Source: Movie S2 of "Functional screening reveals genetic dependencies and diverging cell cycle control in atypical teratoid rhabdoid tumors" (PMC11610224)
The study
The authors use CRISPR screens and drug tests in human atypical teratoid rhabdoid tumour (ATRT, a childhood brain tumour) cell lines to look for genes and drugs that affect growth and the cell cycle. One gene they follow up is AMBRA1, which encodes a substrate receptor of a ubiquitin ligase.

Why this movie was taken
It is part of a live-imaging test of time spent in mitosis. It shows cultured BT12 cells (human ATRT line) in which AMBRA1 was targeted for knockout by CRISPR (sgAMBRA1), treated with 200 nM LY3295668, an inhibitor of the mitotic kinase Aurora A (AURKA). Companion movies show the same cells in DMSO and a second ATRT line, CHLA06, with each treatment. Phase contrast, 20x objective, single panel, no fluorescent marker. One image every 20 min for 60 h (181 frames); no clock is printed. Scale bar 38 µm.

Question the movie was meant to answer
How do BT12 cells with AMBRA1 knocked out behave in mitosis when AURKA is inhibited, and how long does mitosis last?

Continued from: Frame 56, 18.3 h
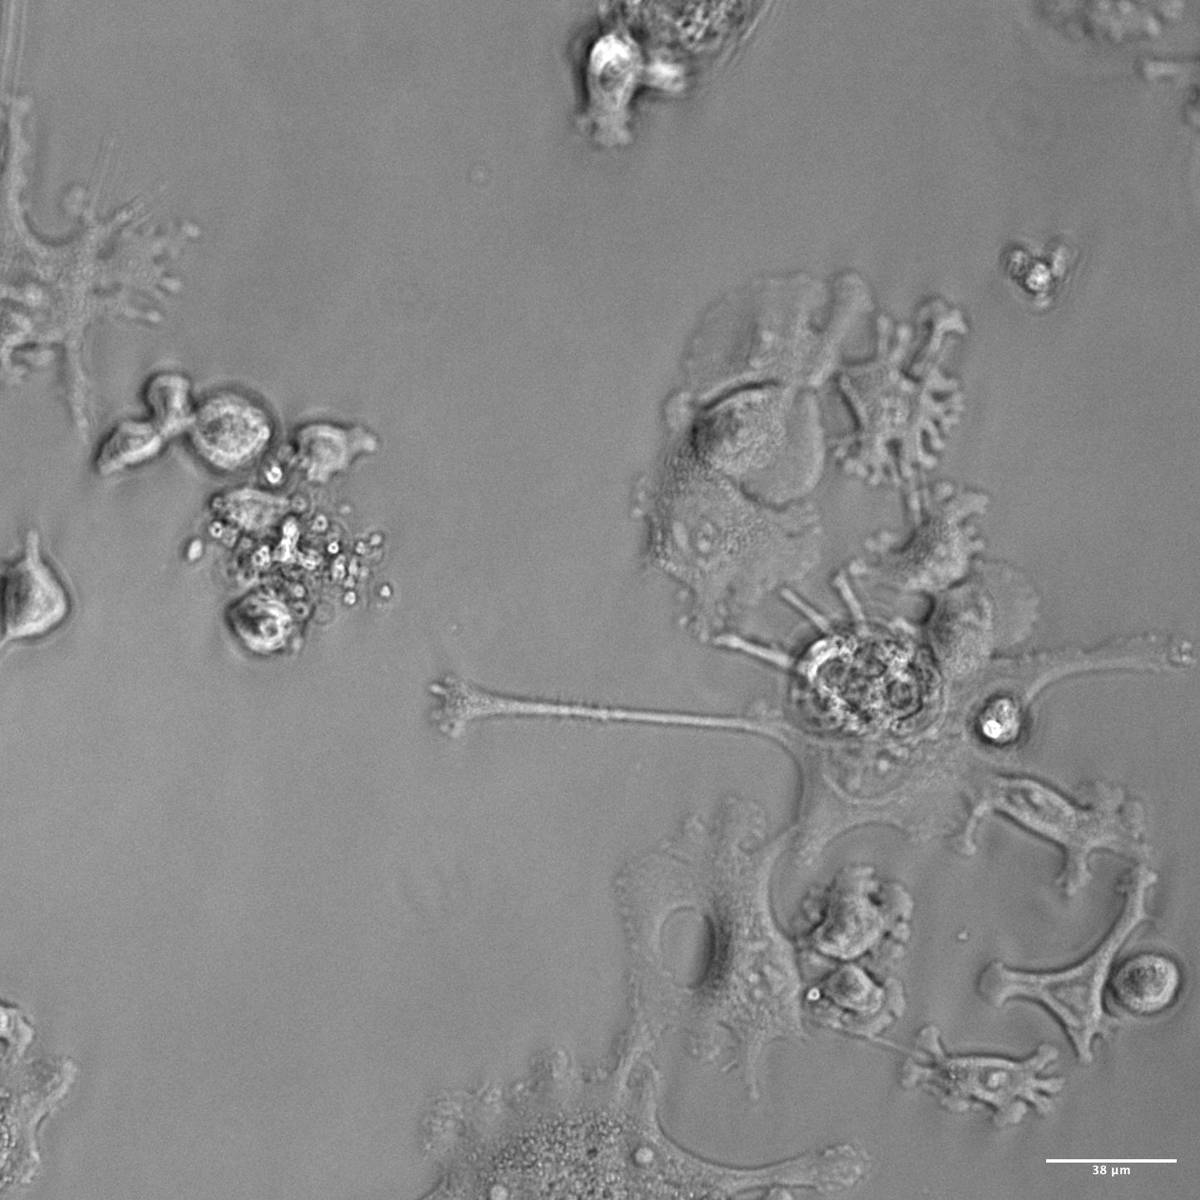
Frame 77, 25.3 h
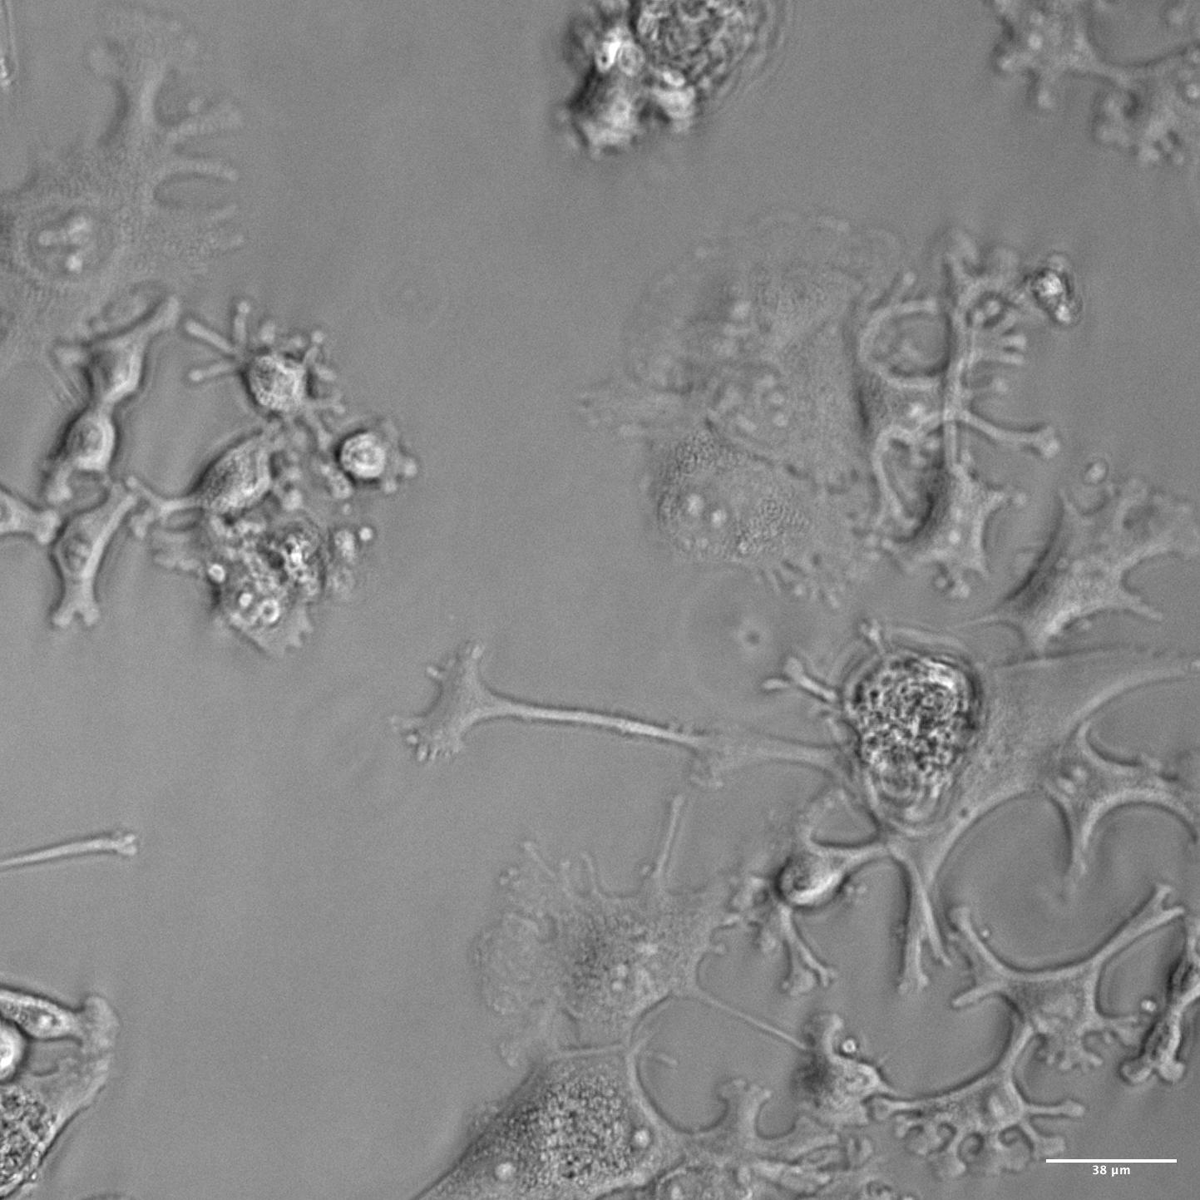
Both cells that were round at the start complete division, so mitosis under Aurora A inhibition still runs through to cytokinesis. The left-cluster cell becomes two by 18.7 h, and its daughters spread branched protrusions from about 21 h. In the lower-right cluster, a cell that rounded at 17.7 h becomes two similar small cells by 19.0 h, about 1.3 h later, and they begin respreading by about 21 h. Equal halves suggest a working bipolar spindle, but missegregated chromosomes would not show here.

The central cell that had domed up without dividing flattens steadily, and several nucleoli reappear in its single outline by about 19–20 h. It has returned to interphase as one cell, as expected after slippage, though a non-mitotic contraction would also recover this way.

No other clear division appears in the cells that can be followed. A cell beneath the granular one pulls its body into a mound by 24.0 h but keeps long anchored arms, so this could be contraction or early rounding. A left-cluster cell becomes compact from about 22.7 h while keeping one anchored foot.

Where the left-cluster cell fragmented, loose blebs become fewer while a neighbour flattens and shows vesicles, probably engulfed debris. The granular cell stays vacuolated, anchored and undivided.

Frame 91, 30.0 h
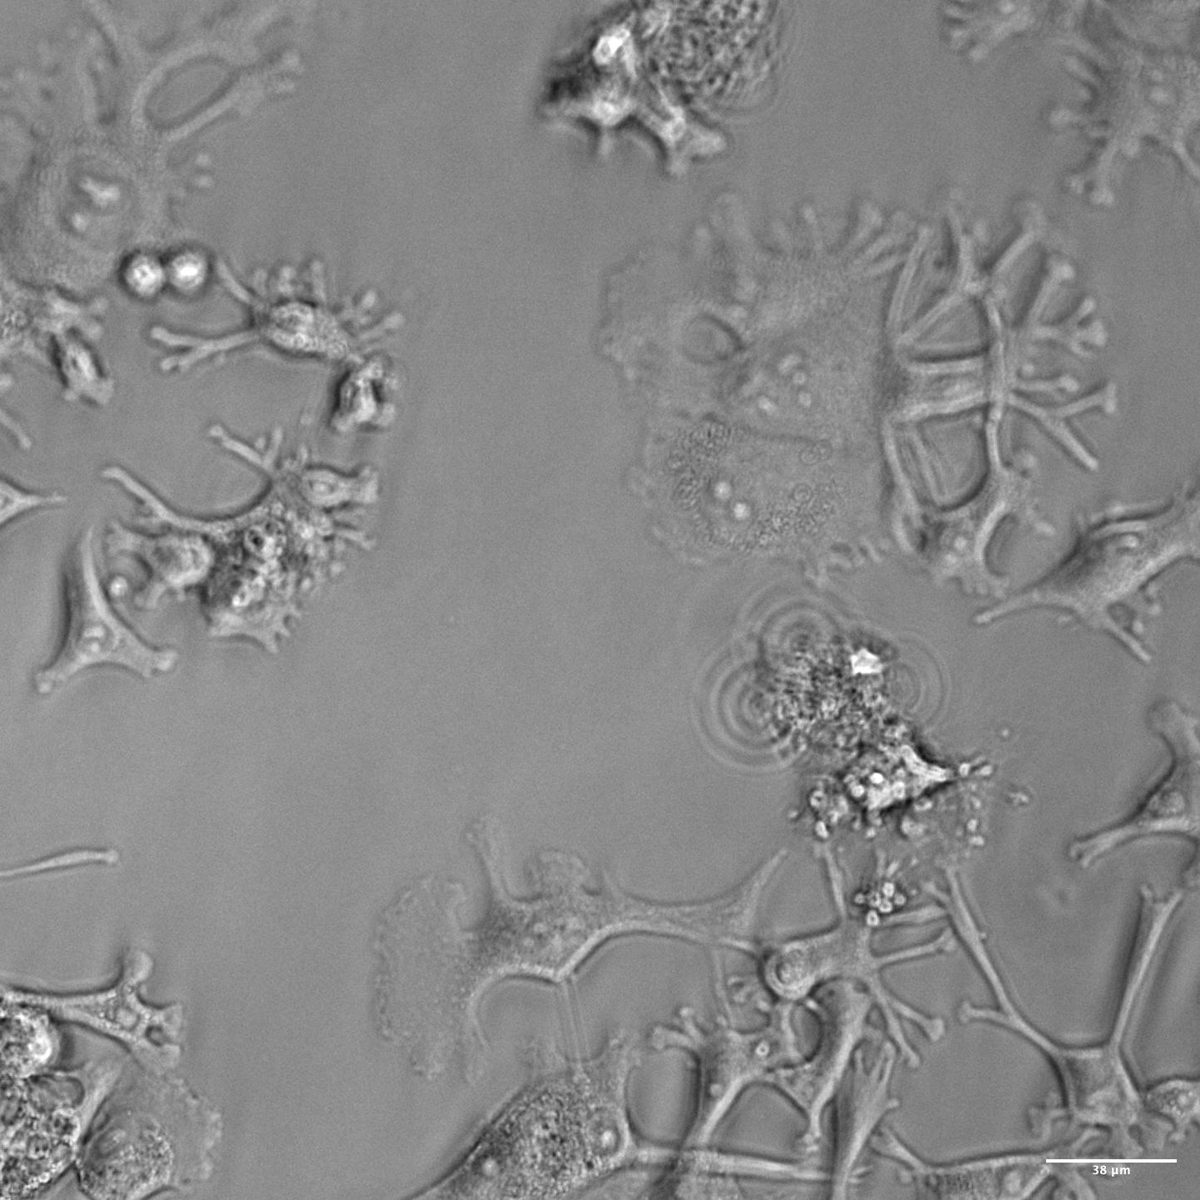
Some cells still divide under Aurora A inhibition, while others die without first passing through an obvious mitotic rounding. The large flat cell under the granular one lets go of the dish between 25.7 and 26.0 h, losing its sheet and long extension as blebs cover its edge, and a dense remnant among beaded fragments is left by 27.0 h. Such rapid collapse resembles apoptosis, with caspase-driven contraction and blebbing, but necrosis after blebbing cannot be excluded. The granular mass is displaced and probably dying too.

Three left-cluster cells divide. The compact one keeps its foot until 25.7 h, is a free sphere by 26.0 h and becomes two by 28.0 h, so its fully rounded phase lasted about 2 h, longer than its neighbours'. An elongated cell beside it is a sphere by 26.7 h and two by 27.3 h. The branched cell above them recoils off its arms between 28.3 and 28.7 h and is two small cells by 29.3 h. These last two take about 1 h or less, so their checkpoint was satisfied quickly.

The mound-shaped cell extends more arms, favouring contraction over mitotic rounding.

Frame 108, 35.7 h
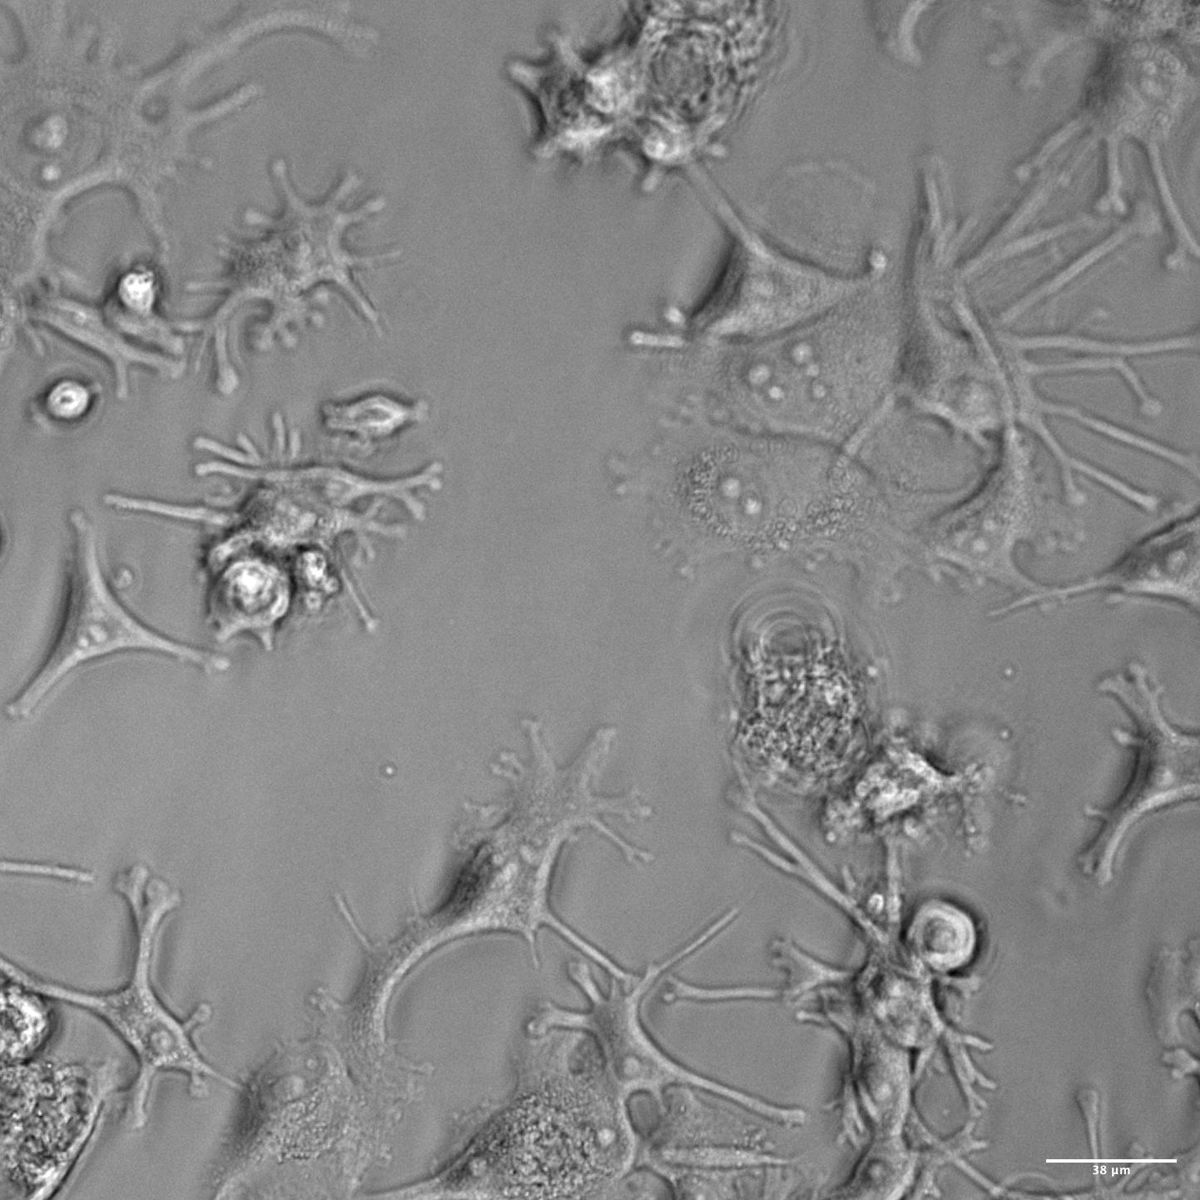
Few cells enter mitosis here, and no division can be confirmed. In the lower-right cluster, a flat, branched cell lets go of its distant anchors between 34.0 and 34.3 h, probably recoils along its attached arm, and is a sphere about 25 µm across by 34.7 h. This abrupt rounding fits mitotic entry. An hour later the sphere is about 20 µm, without a clear second daughter, so division, flattening or a focus change all remain possible.

In the left cluster, a cell within the granular clump has rounded to about 23 µm beside a smaller, lumpy body, so mitosis and death are both plausible. Daughters recover unevenly. The pair born at 29.3 h draws together by 31.0 h; from about 33 h a stalk-like foot grows from it and flattens, probably one daughter spreading, while the other stays small and refractile. Of the pair born at 27.3 h, one spreads and the other withdraws its feet by about 32 h and stays round.

Interphase cells keep remodelling their adhesions: the lower central cell replaces its sideways lamella with an upward one, while an upper-colony cell gathers into a compact, tethered body. Nucleoli remain visible in the flat cells beneath it, so those nuclei are intact.

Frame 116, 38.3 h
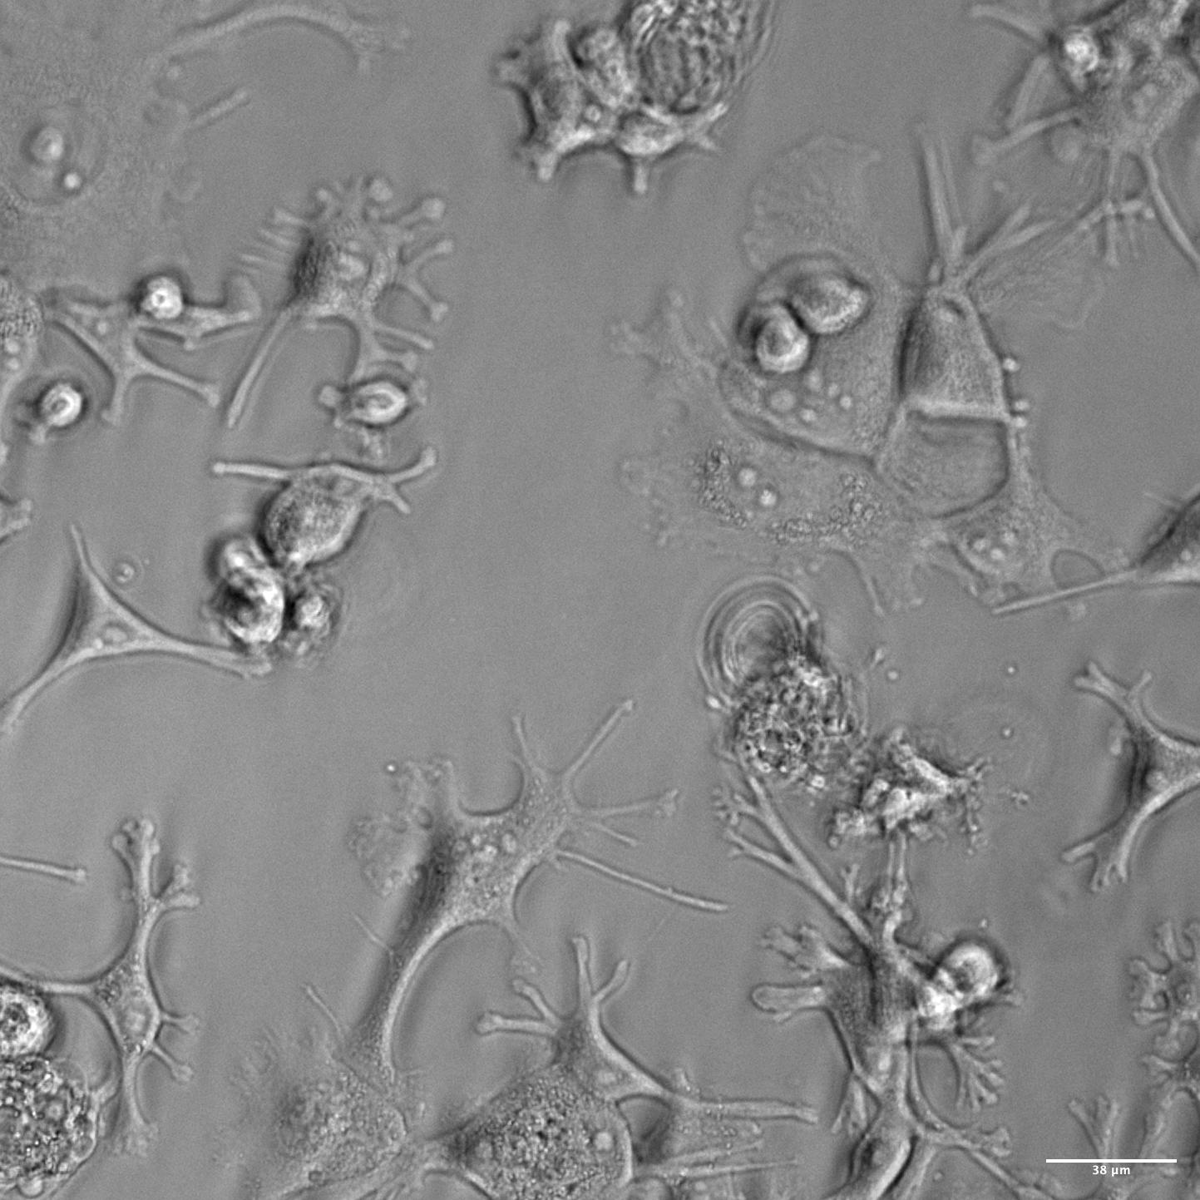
Aurora A-inhibited cells can still pass through mitosis quickly. In the upper central colony, the compact, tethered cell pulls in its processes by 36.0 h, rounds on top of its flat neighbour by 36.7–37.0 h and becomes two similar cells by 37.3 h. I read its gathering as adhesion remodelling, but it was probably the prelude to this division. From anchored cell to two daughters takes at most about 1.7 h, so its spindle satisfied the checkpoint without a long hold, though chromosome errors would be invisible. In the upper-right group, a sphere present at 36.3–37.0 h is replaced by two round bodies by 37.7 h, probably another division.

In the left cluster, the many-armed cell withdraws most of its protrusions between 37.7 and 38.3 h and becomes an ovoid body still held by its upper arms, probably entering mitosis. The refractile cell beneath it becomes lobed, so division and blebbing both remain possible.

The lower-right sphere loses its outline at 36.0 h, and from 36.3 h a smaller sphere lies against a lumpy, refractile body. A division with blebbing, under 2 h after rounding, is plausible, but their unequal look leaves it unproven.

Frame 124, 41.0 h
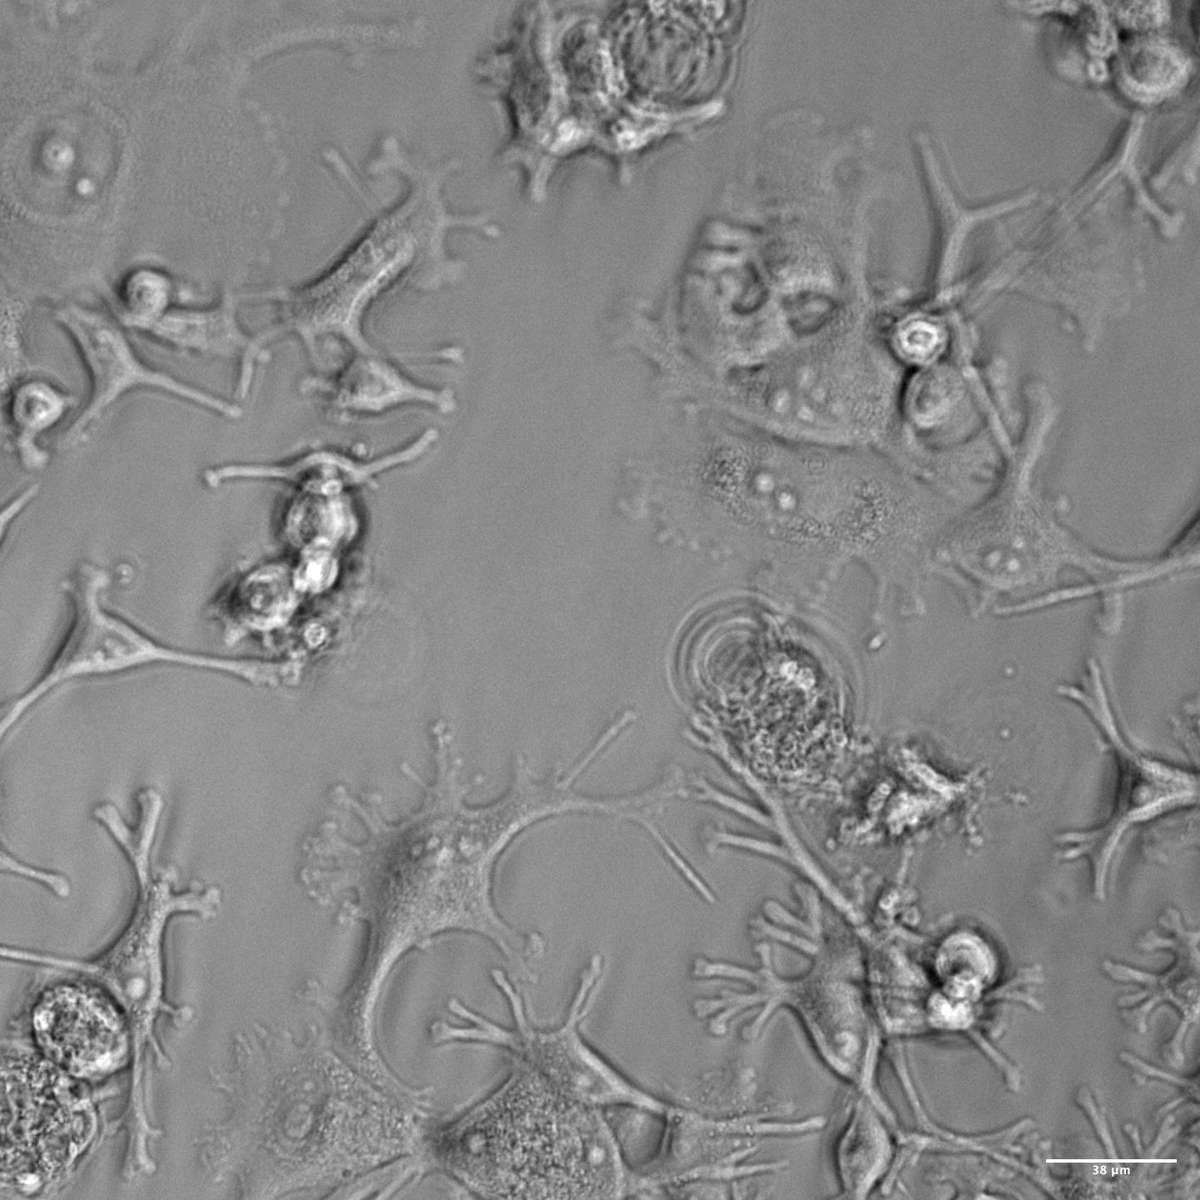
Another Aurora A-inhibited cell completes a rapid mitosis. In the upper central colony, a tethered cell draws into a box by 38.3 h, is nearly spherical by 39.7 h and becomes two cells by 40.0 h, one of them still highly refractile at 41.0 h. That is about 1.7 h from gathering to division, with full rounding lasting well under 1 h, so its checkpoint was satisfied without a long hold, although chromosome errors would not show. The pair born there by 37.3 h flattens onto its neighbour from 39.3 h, consistent with viable daughters returning to interphase.

Other cells behave less cleanly. The left-cluster cell that withdrew its arms stays rounded and undivided for at least 2.7 h, probably a slower mitosis, though early death is possible. The lower-right sphere and its bright companion still have not respread about six hours after rounding, which favours failed division or death over a normal pair. One small refractile cell below the branched left-hand cell does flatten and extend arms, so poor spreading was not always fatal. A cell at the upper-right edge contracts at 39.7 h and is rounded by 40.3 h, which may be a new mitosis.

